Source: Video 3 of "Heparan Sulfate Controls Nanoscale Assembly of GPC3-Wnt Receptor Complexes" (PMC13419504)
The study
Glypican-3 (GPC3) is a heparan sulfate proteoglycan tethered to the cell membrane by a GPI anchor and highly expressed in liver cancer. The authors use confocal imaging, MINFLUX nanoscopy, photobleaching recovery and single-molecule tracking in cultured human hepatoma cells to study how GPC3 is arranged, how it moves, and how this relates to Wnt3a signalling.

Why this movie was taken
It is part of the basic description of where GPC3 is in living cells. The cells are Hep3B-SC22 (Hep3B with GPC3 knocked out) stably expressing EGFP-tagged GPC3. Green is EGFP-GPC3, the only channel; there is no separate marker for membrane, nucleus or cytoskeleton. No drug or ligand is mentioned. Single panel, spinning-disk confocal, 60x objective, images denoised after acquisition; the focal plane is not stated. One frame every 15 min for 55 h (221 frames), no printed clock. Scale bar 10 µm.

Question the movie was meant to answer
How is GPC3 distributed in living hepatoma cells, and does that distribution change over time?

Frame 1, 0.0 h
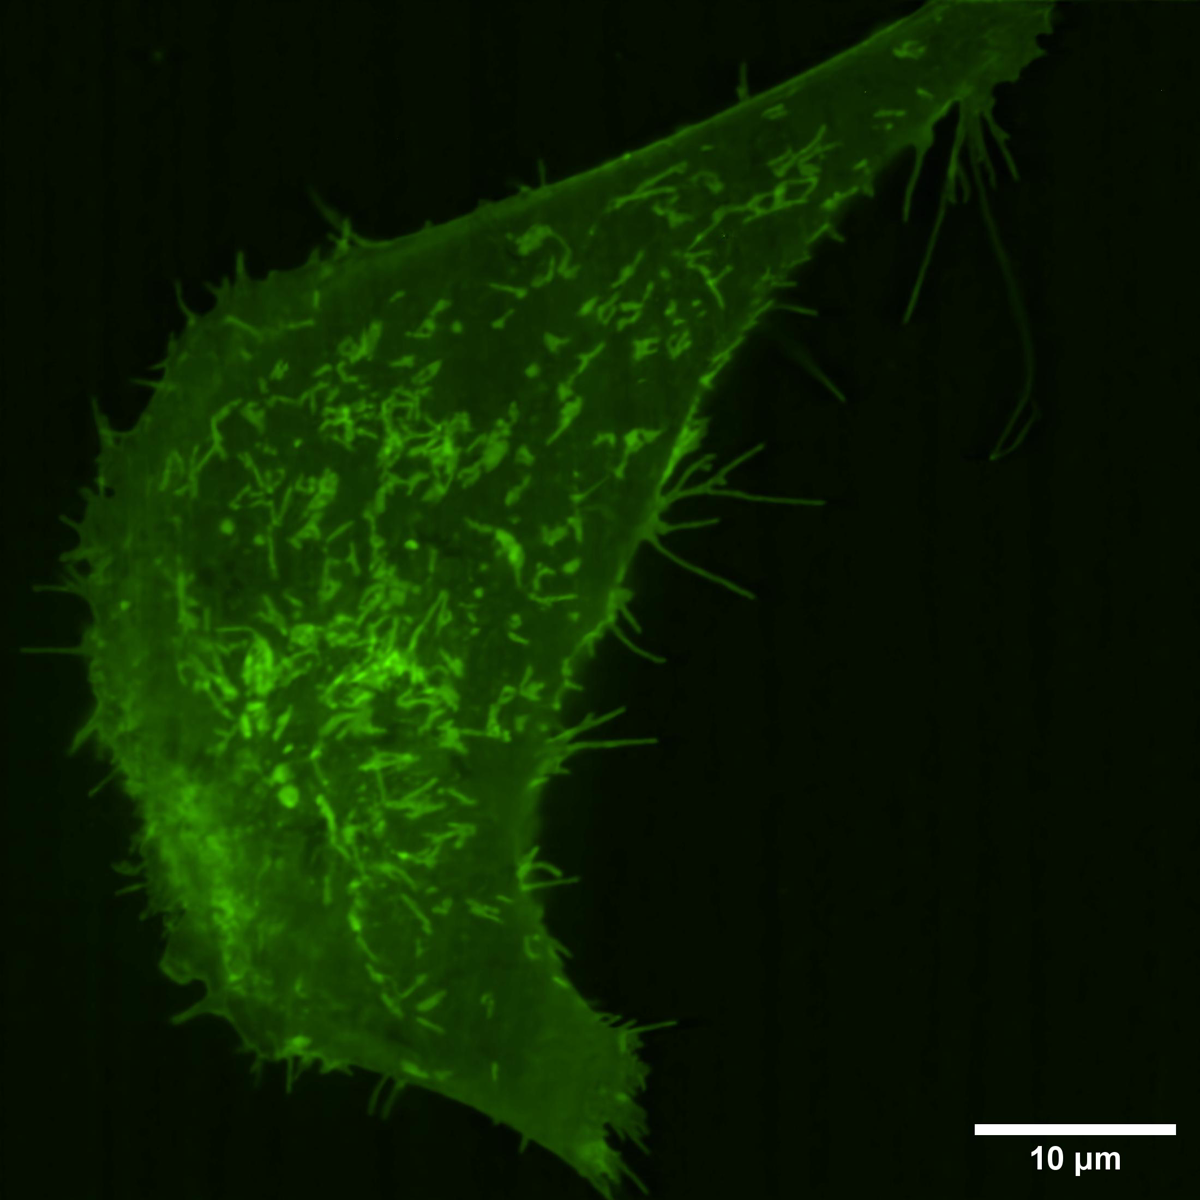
Glypican-3 is a heparan sulfate proteoglycan held in the outer leaflet of the plasma membrane by a lipid (GPI) anchor. It is made in the ER, passes through the Golgi to the surface, and can be endocytosed or shed. In other work it binds Wnts and Frizzled, so where it sits could shape where a hepatoma cell meets its ligand. Here tagged GPC3 replaces the knocked-out protein, and the movie asks whether its surface pattern is fixed or remodelled over 55 h without added Wnt.

At the start, one well-spread cell stretches two arms around a concave margin, probably held at adhesions near their tips. GPC3 coats the membrane continuously, out along fine filopodia or retraction fibres, some over 10 µm long. Over the cell body it marks many rods and curls, mostly 1–3 µm, densest centrally. These are probably microvilli or small folds lying over the upper surface; the lack of a clear nuclear shadow fits a surface-weighted view, though internal tubules remain possible. A folded membrane packs more surface into each spot, so brightness alone does not prove GPC3 is concentrated there. A few round bodies are probably endosomes or lysosomes, and the hazier flank may be thicker cytoplasm or secretory-pathway GPC3.

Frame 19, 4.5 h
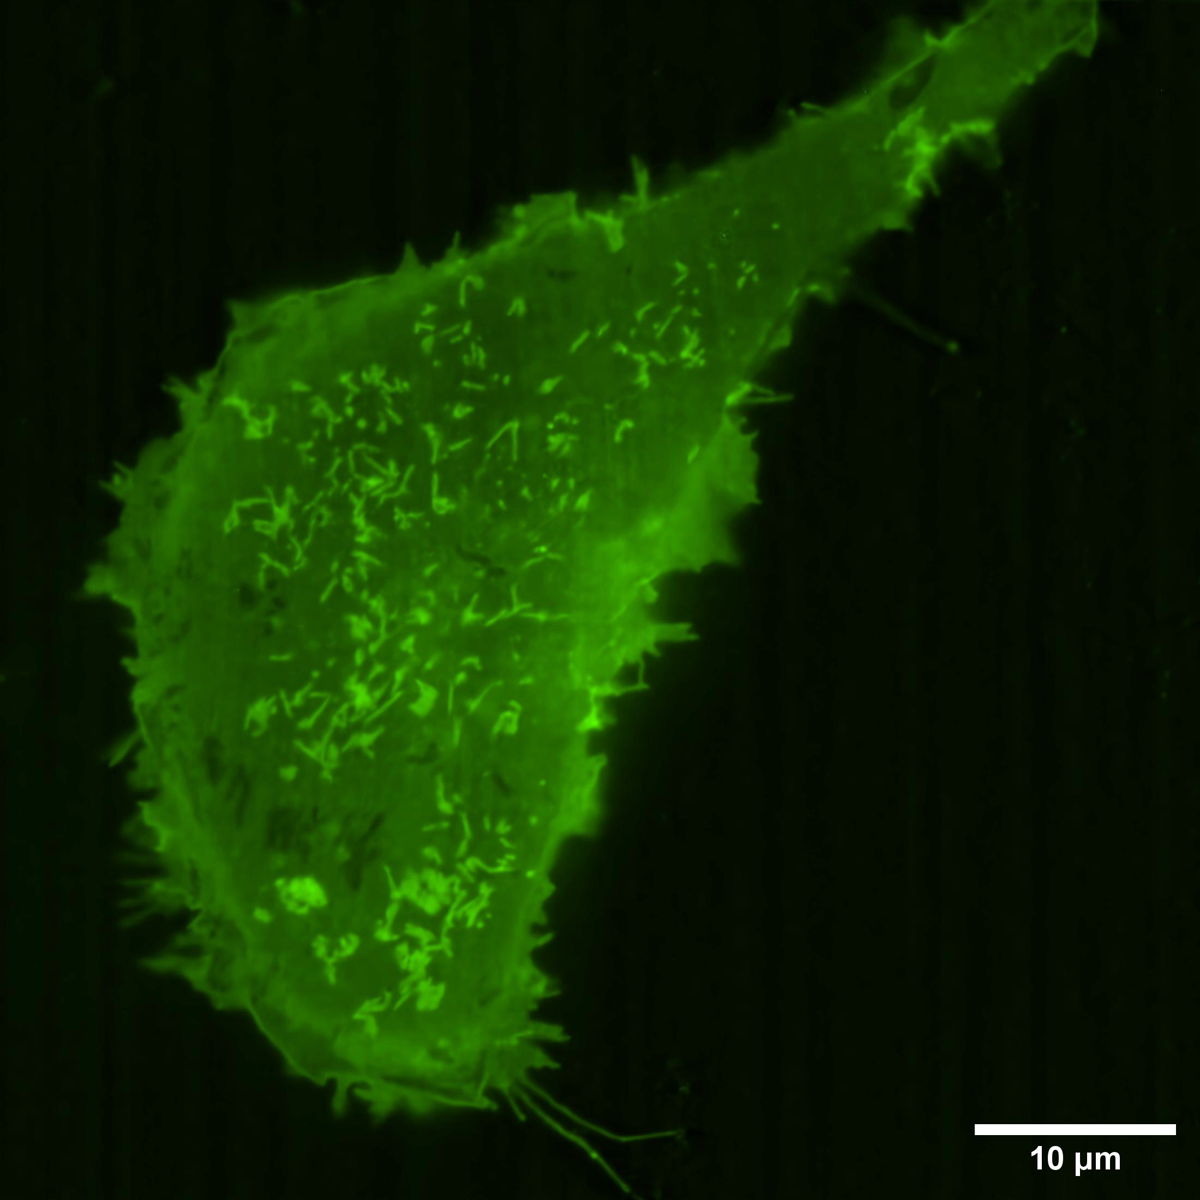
The cell gave up one of its two anchors and rebuilt its edge, and GPC3 moved with the membrane. The lower arm pulled in over the first hour, starting abruptly within 15 min, and left GPC3-coated retraction fibres tethered at its old position, as expected when adhesions release and actomyosin tension shortens the arm. From about 1.8 h the formerly concave side pushed outward by roughly 3–5 µm, replacing most of its long fibres with broad, ruffled lamella, probably driven by branched actin.

The rods crowded into dense, tangled patches as soon as the arm retracted and covered about 30% of the body until 1.2 h. They then thinned to about 10% by 3.5 h while the cell respread, and largely left the upper arm. Slack membrane from the retraction may have gathered into folds and later been reused for spreading; the timing fits, though a focus change could contribute.

Flat membrane between the rods brightened about 1.7-fold, which folding cannot explain. GPC3 is probably accumulating on the surface, although better focus may add to it early on.

GPC3-poor streaks appear along the outer flank from about 1.5 h, possibly adhesions excluding this bulky proteoglycan. If so, the plane lies near the underside, and my placing of the rods on the upper surface becomes less secure; they could be ventral folds or tubules.

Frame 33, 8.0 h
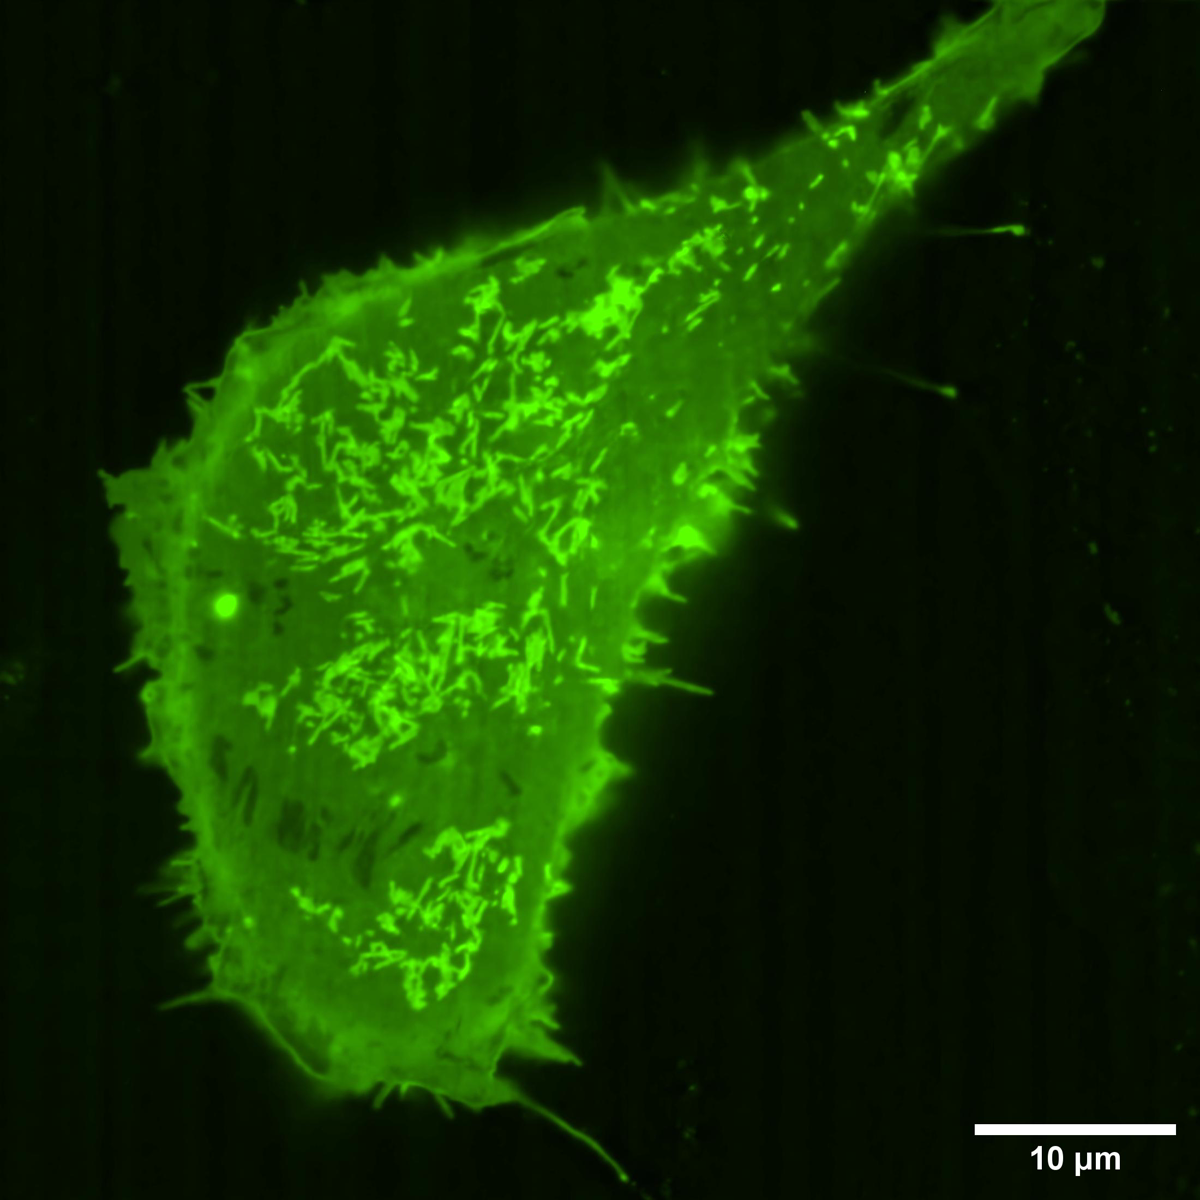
The cell paused its spreading while its surface folds kept turning over and its membrane gained GPC3. The broad lamella on the formerly concave side broke into smaller lobes and was largely a spiky, filopodia-rich edge by 6.8 h, while the body edge crept only about 1–2 µm. Branched-actin protrusion there probably subsided.

The rods multiplied from 5.0 h and re-entered the arm. Their arrangement differed at each later time, and by 8.0 h they had gathered into dense tracts with nearly bare membrane between. Their straight 1–3 µm form fits actin-cored microvilli. Less protrusion may have left spare membrane to fold.

The rods brightened, but so did the flat membrane between them and the thin flank, by about 1.4-fold, while the background stayed constant. The whole coat is therefore probably becoming denser in GPC3, as expected if delivery to the surface outpaces endocytosis and shedding; a drift in illumination cannot be excluded.

The GPC3-poor streaks stayed in place, so they are a separate, more stable structure. Adhesions remain plausible for the flank streaks, less so for the curved central ones. Because the streaks stayed visible, a large focus shift is unlikely to explain these changes. The round body at 8.0 h may be an endosome or a surface bleb.

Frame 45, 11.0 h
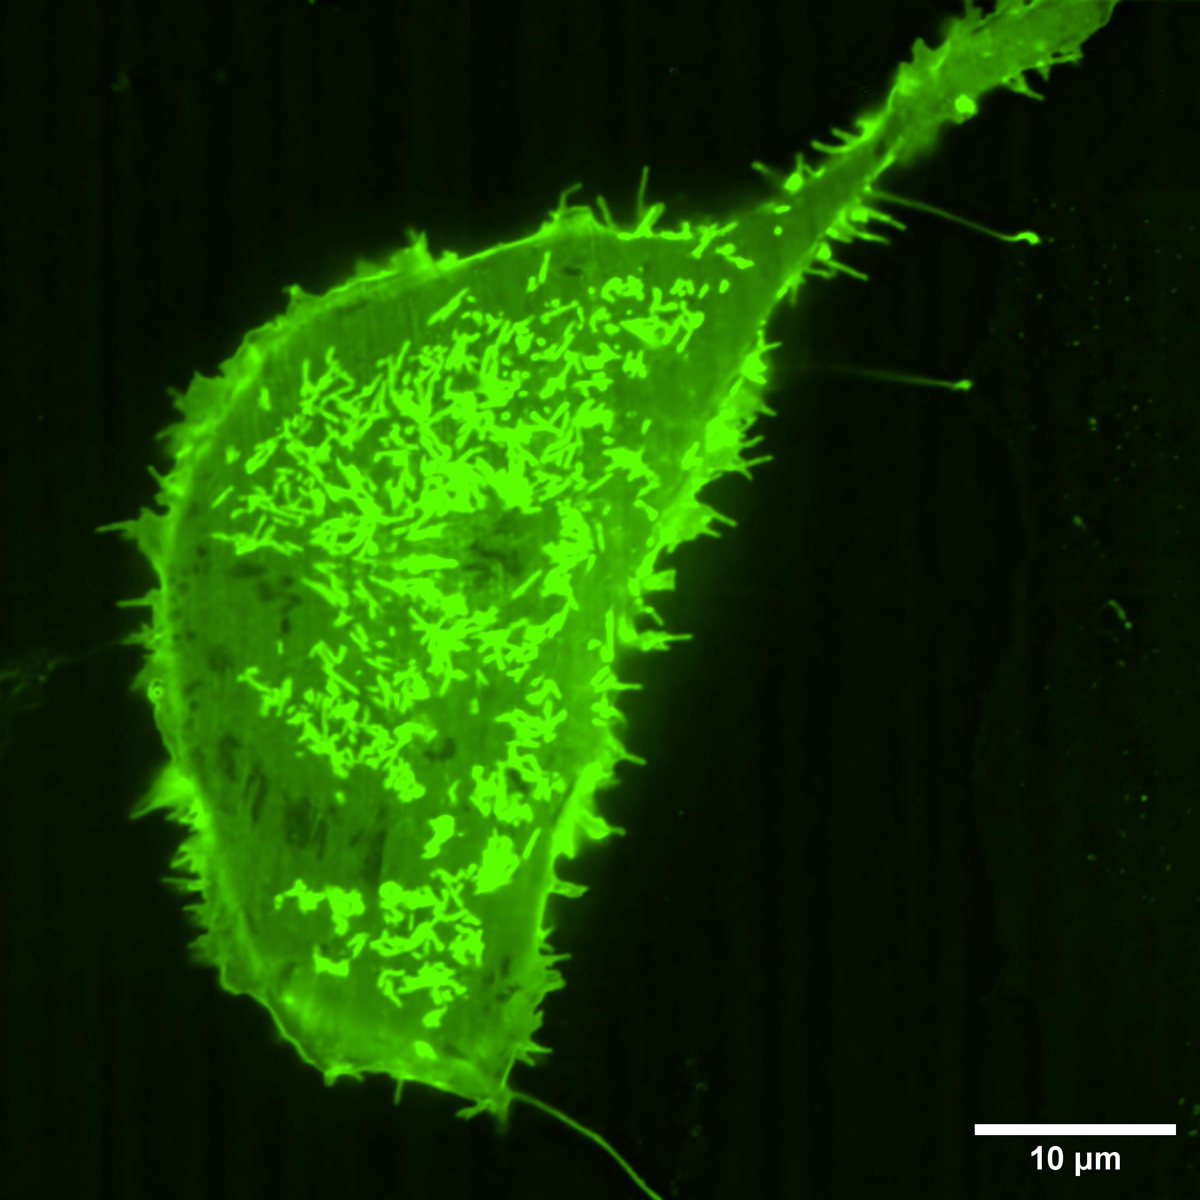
The cell is drawing in its margins and narrowing its arm, while more of its GPC3-coated membrane is held in surface folds. The arm thinned and lost most of its rods. Spiky protrusions now line the arm and body, while fibre tips beyond the concave edge stayed nearly in place, as expected if they are still stuck down. Over the body, rods crowded and thickened until the gap between the upper and middle tracts largely filled by 11.0 h. Contraction probably leaves slack membrane for microvilli or folds to take up. Flat membrane brightened by a further fifth, so added GPC3 probably contributes to the brighter rods as well.

A roughly 10 µm, GPC3-bright crescent was present near the lower end at 10.5 h but gone by 11.0 h, leaving short, clumped rods. Its shape and brief life suggest a dorsal ruffle or macropinocytic cup, though uptake was not seen, and a collapsed bleb is possible. The crescent is saturated, so it may be piled-up membrane rather than concentrated GPC3. The flank streaks persisted throughout, so this upheaval left the presumed adhesions intact.

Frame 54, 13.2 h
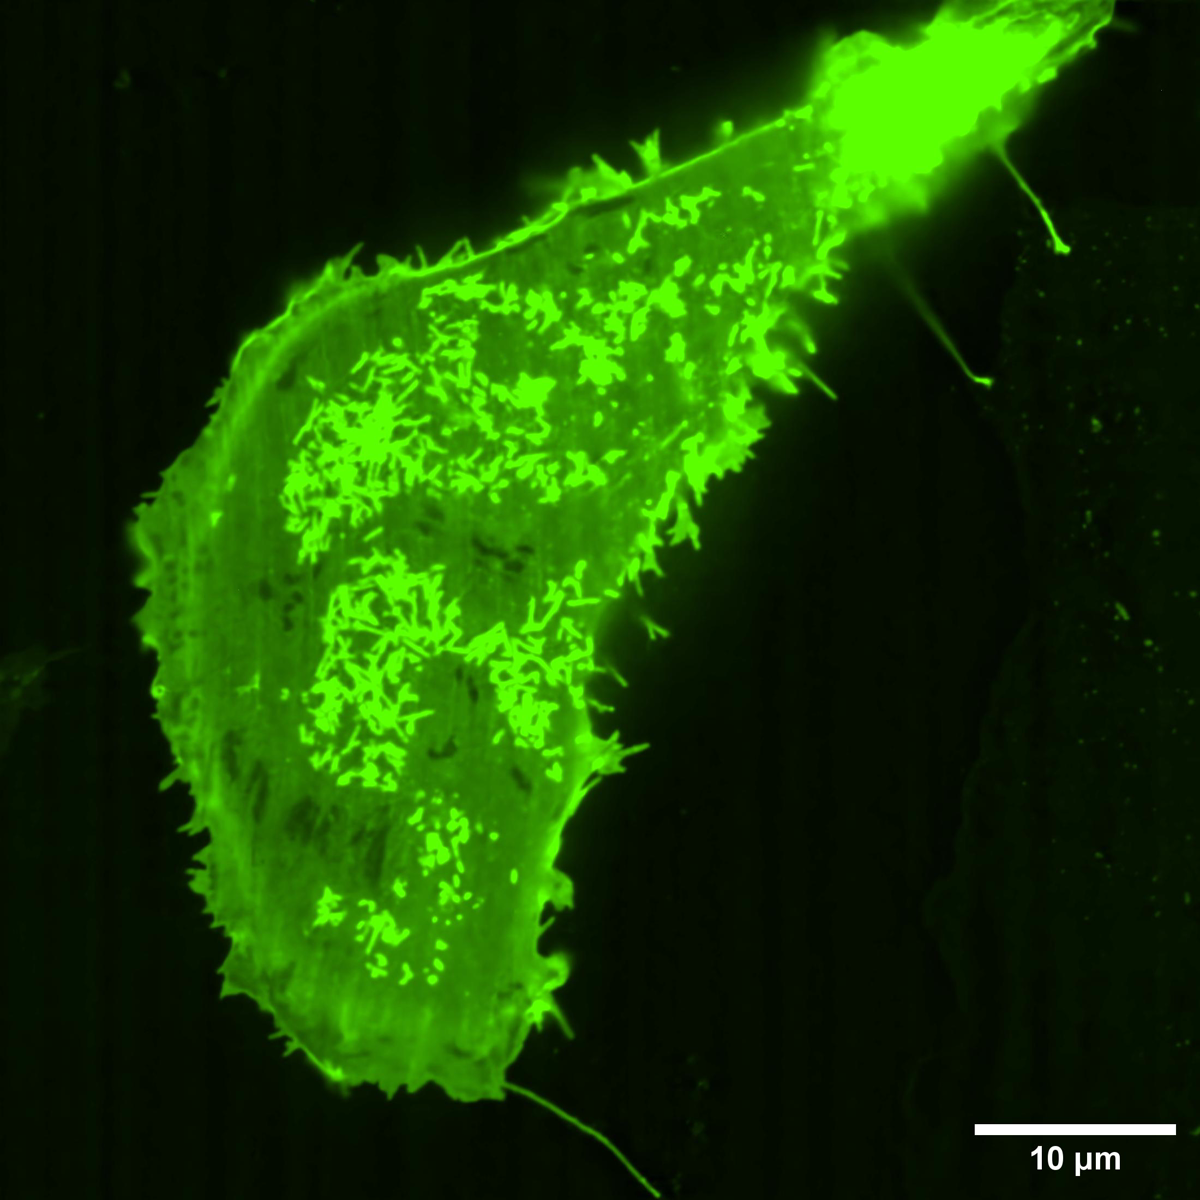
The cell is repeatedly throwing up large, GPC3-coated membrane sheets, probably actin-driven dorsal ruffles. A broken ring roughly 15–20 µm across filled the central body at 11.5 h, branching sheets occupied the upper body at 11.8 h, and a patch lay toward the lower end at 12.0 h. Each had largely dispersed by the next frame shown, and rods again covered the upper body by 12.0 h. This recurrence favours ruffling over a collapsed bleb for the 10.5 h crescent. Hep3B cells are known to make circular dorsal ruffles, occasionally even in ordinary culture, and after growth factor the rings are often broken [PMC9264614]. Folds and ruffles may draw on the same membrane and actin, but one travelling wave cannot be told from separate bursts at this sampling.

From 12.5 h the arm thickened, and by 13.2 h it held a dense, hazy mass, perhaps piled-up ruffles or a bulge of cytoplasm. Its junction with the body widened while lower-body rods thinned, suggesting redistribution toward the arm. The flank streaks persisted, so the underside probably stayed attached. The flat membrane, which is not saturated, stopped brightening, so GPC3 build-up has levelled off there; density inside the saturated sheets cannot be judged.

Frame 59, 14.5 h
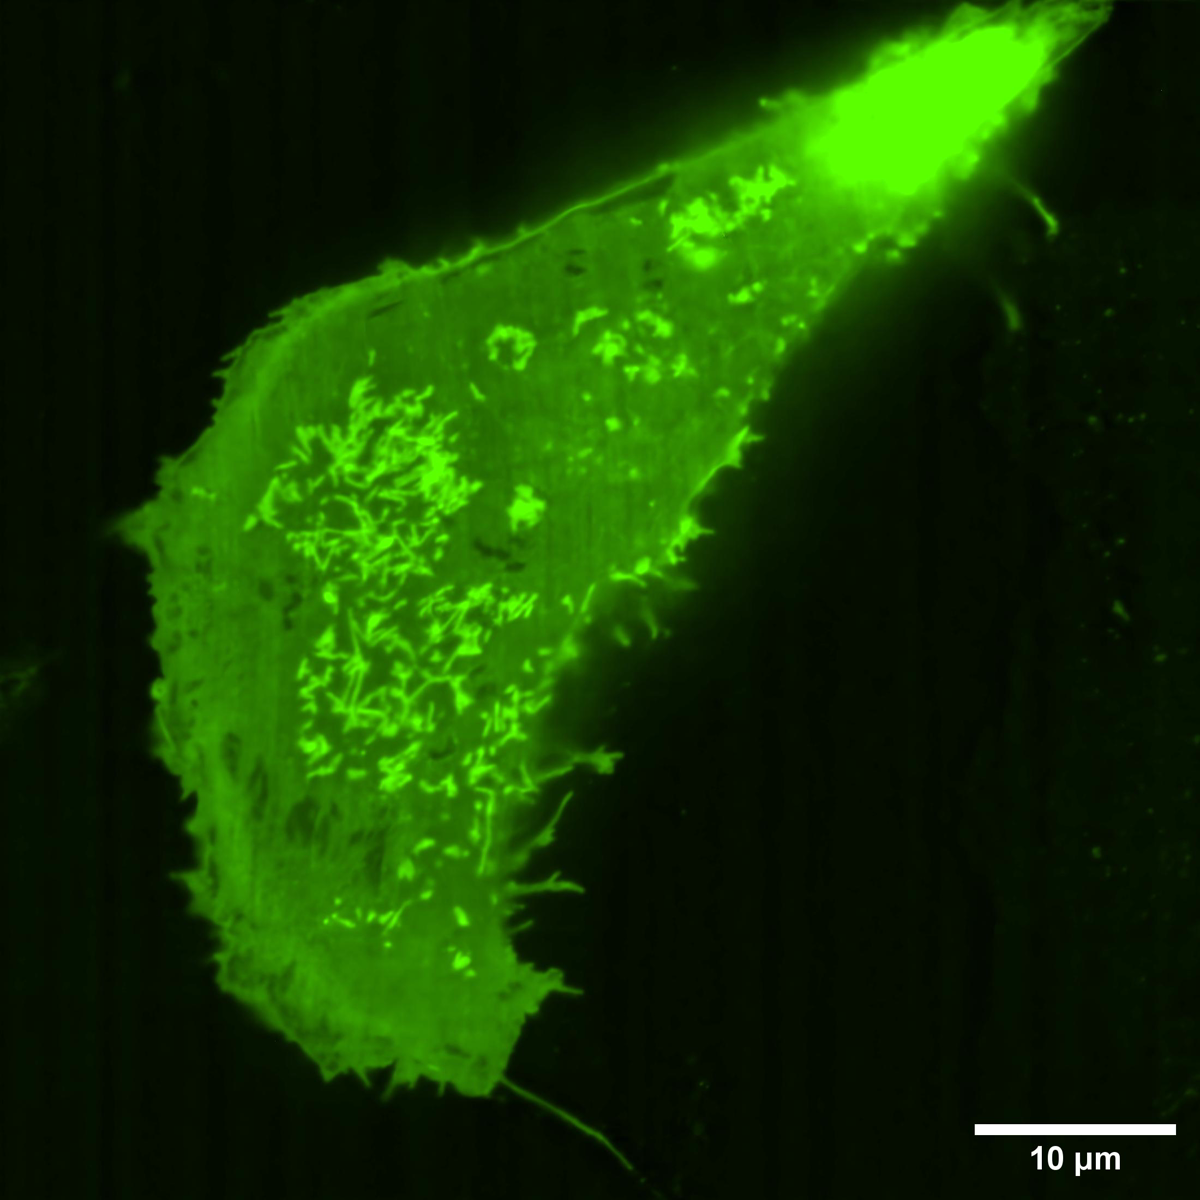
The cell's arm now holds a stable, tall bulge while its surface folds withdraw from the neighbouring part of the body. The dense, GPC3-bright mass has lasted 75 min and become smoother and more lens-shaped. Earlier ruffles dispersed within about 15 min, so this is more likely thickened cytoplasm under folded membrane than piled-up ruffles, a possibility I raised at 13.2 h. Its haze fits height, but without other markers its contents are unknown.

Rods thinned beside the arm from 14.0 h, leaving small clusters and a ring about 2 µm wide, while dense rods persisted mid-body and bridged the former gap there. The bulge may be drawing on nearby membrane, though local microvillar disassembly is equally possible.

Between 14.2 and 14.5 h the lower concave margin pulled in by about 3 µm, leaving GPC3-coated fibres. Near the arm, two long fibres shortened, probably losing attachment. The flank and central streaks stayed put, so most presumed adhesions held.

